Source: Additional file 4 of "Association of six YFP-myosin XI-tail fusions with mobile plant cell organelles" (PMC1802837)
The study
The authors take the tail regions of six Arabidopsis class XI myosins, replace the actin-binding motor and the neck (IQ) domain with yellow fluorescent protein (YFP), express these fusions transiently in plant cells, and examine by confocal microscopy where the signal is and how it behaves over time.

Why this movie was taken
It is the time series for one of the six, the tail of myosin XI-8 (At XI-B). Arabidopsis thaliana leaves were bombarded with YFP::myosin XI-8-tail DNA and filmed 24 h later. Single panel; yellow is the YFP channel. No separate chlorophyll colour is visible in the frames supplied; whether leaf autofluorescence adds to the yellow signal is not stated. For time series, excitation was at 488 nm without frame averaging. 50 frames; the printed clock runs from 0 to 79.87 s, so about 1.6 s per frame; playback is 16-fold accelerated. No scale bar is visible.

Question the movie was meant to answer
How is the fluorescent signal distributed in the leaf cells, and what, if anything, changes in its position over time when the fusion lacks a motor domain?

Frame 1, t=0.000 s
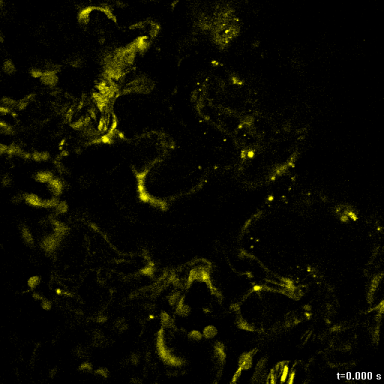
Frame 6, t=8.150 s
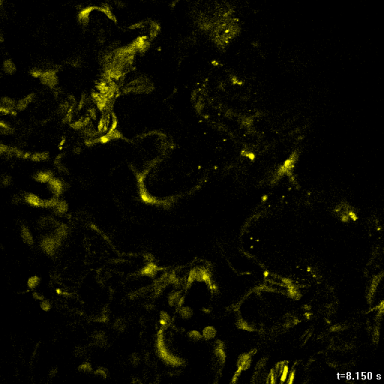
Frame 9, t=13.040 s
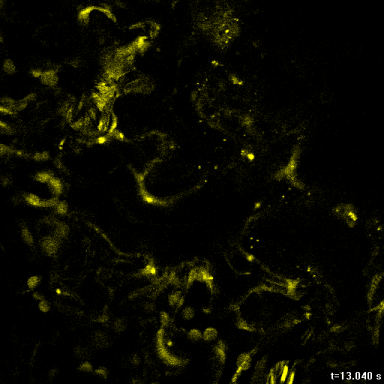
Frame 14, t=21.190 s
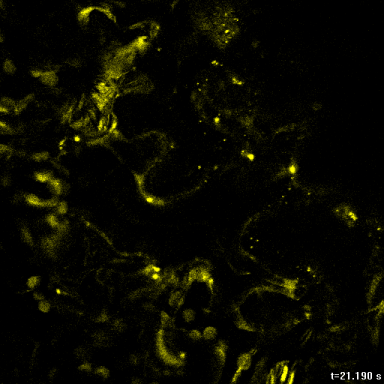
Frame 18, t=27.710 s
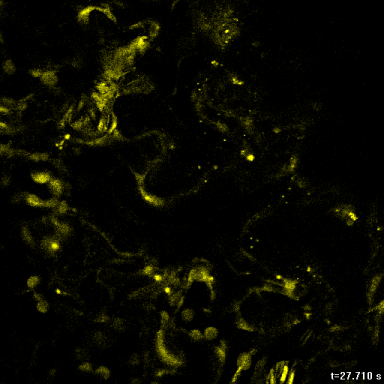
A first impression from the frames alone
Inverted size-mobility relation: the smallest puncta are locked in place while larger, brighter bodies travel past them. Frames: the trio keeps its geometry for 80 s and the junction dots keep their order, while larger bodies run, creep and reverse alongside. Knowledge: passive diffusion or bulk flow should move small free particles at least as readily as large ones. Inference: the small dots are anchored and form a separate population. Candidates include plasmodesmata or pit fields, ER-plasma membrane contact sites, cortical aggregates, or tail-bound cargo whose motor is blocked. The large bodies would then be organelles still driven by native motors. One tail could have both a cortical site and an organelle site.

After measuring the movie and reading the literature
Smallest dots stay fixed; some larger bodies move
In one half of this leaf movie 23 of 27 of the tiniest yellow dots stay locked to the tissue while some larger bodies travel, but nothing shows that the tiny dots carry the myosin tail rather than being background spots.

A motorless piece of myosin XI-8 fused to YFP was expressed in bombarded Arabidopsis leaf. The first reader saw that the smallest dots never move while larger bodies pass. The decisive tests of what those dots are, namely an untransformed leaf, a spectral scan, a marker or photobleaching, do not exist for this movie, so their identity stays open.

The core of the observation holds in a narrower form. Of 27 small tracks, 23 are fixed, three are intermediate, and the one mobile track is probably a linking error where a bright mass crosses fixed dots. After drift removal 18 of 19 long-lived small dots stay within 0.03-0.09 px, and they drift with the leaf, so they belong to the specimen. Small moving dots injected into the frames were found.

Three things trim it. All 27 small tracks lie in the right half of the field, none among 52 tracks on the left, where most movers are. The contrast survives inside the right half (23 of 27 small fixed, 10 of 29 large fixed, p=1.4e-4), but 'whole field' is wrong. Size does not set mobility smoothly: 16 of 71 large tracks are fixed as well. And the movers are not brighter at the peak. The loosest linking gave ten small 'movers'; seven are swaps between fixed neighbours, three are unresolved.

The pattern does not recur. Small spots are fixed in 3 of 35 tracks with the XI-17 tail in bombarded Arabidopsis, 11 of 39 for peroxisomes, 7 of 35 with XI-15 in onion and 5 of 59 with XI-6-nocoil. There is no second XI-8 movie.

What the dots are is inference. Twelve of 19 sit in nearly black surroundings, the channel admits plastid-like and stomatal structures, and tungsten had been fired into the leaf. I put signal that does not report the tail near 48%. A true cortical binding site is near 32%: tiny and large XI-8 dots occur together in infiltrated tobacco, without bombardment (Fig. 8A), though only as a still. Bleaching cannot decide. One tail having both a cortical and an organelle site is not excluded and not shown.

The paper reports mean motility per construct and no fixed class. The nearest known result is the class VIII ATM1 tail, whose cortical dots are almost all stationary while cytoplasm moves past; stationary vesicles are also known with other class XI tail parts. If the dots carry the tail, this is a new case of that kind, from one movie.

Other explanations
1. Anchored tail-labelled cortical sites (plasmodesmata/pit fields, ER-plasma membrane contacts, plasma-membrane spots), about 32%. For: exact fixity; dots along a junction; Fig. 8A; class VIII ATM1 IQ-tail behaves so. Against: no marker; many dots lie off visible cytoplasm; not in the four other movies.

2. Tail-bound vesicles or aggregates stalled by the tail, about 14%. For: stationary vesicles are recorded with other XI tail parts. Against: residuals of 0.03-0.09 px argue against free stalled vesicles; larger bodies still move, though whether in the same cell is unknown.

3. One population with mobility graded by size, about 3%. For: Spearman 0.36. Against: 16 of 71 large tracks fixed; small tracks nearly all fixed instead of slower; no repeat.

4. Selection, linking or motion-blur bias, about 2%. For: loose linking gives 10 small mobile tracks, three unresolved. Against: injected small movers recovered as small; same code finds many small movers in S2, S5, S6 and S7; difference survives six other settings.

5. Optical or processing fixed pattern, about 1%. Against: dots move with the tissue drift.

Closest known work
NEAREST: PMC2275265 (passages opened): myosin VIII ATM1 IQ-tail forms 590 +/- 180 nm dots at the plasma membrane, the vast majority stationary and under 1% motile, while cytoplasm and endosomes move past; also in plasmodesmata-rich pit fields. Same: headless plant myosin, fixed dots beside moving organelles. Differs: class VIII, with markers, no size comparison. Left as new: only that a comparable fixed class of small dots appears in one XI-8 (XI-B) tail movie, if those dots are tail at all.

PMC3807578 (passages opened): XI-B PAL sub-domain labels some Golgi, vesicles and nuclear envelope, with rapid motility; stationary vesicles with DIL fusions or several PALs together. Differs: 42-residue fragment; stalling not tied to small size.

PMC4033215 (passages opened): XI tails raise persistent ER tubules, cisternae and puncta; anchoring to the plasma membrane discussed. Differs: ER marker scored; XI-B not in the list tested.

PMC8153422 (passages opened): XI tails slow P-bodies; no fixed tail dots in the passages read.

PMC3432474 (passages opened): full-length XI-K on motile vesicles; fragment localisation varies between cells.

PMC5592081 (passages opened): bombardment method; nothing on particle signal.

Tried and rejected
Bleaching as a test of whether dots are YFP: dots keep 95%, cytoplasm regions fall or stay level with flow, some chloroplast regions rise; not discriminating. Global Spearman over all tracks mixes in textured autofluorescence and link swaps; replaced by isolated spots. A loose static detector gave 211 peaks, many being texture. Whole-field size-mobility claim dropped once all small dots proved to be in the right half; retested within that half. S3 yields too few tracks. No scale bar, so no physical size or speed. Searches for autofluorescent or bombardment-debris dots found nothing decisive.

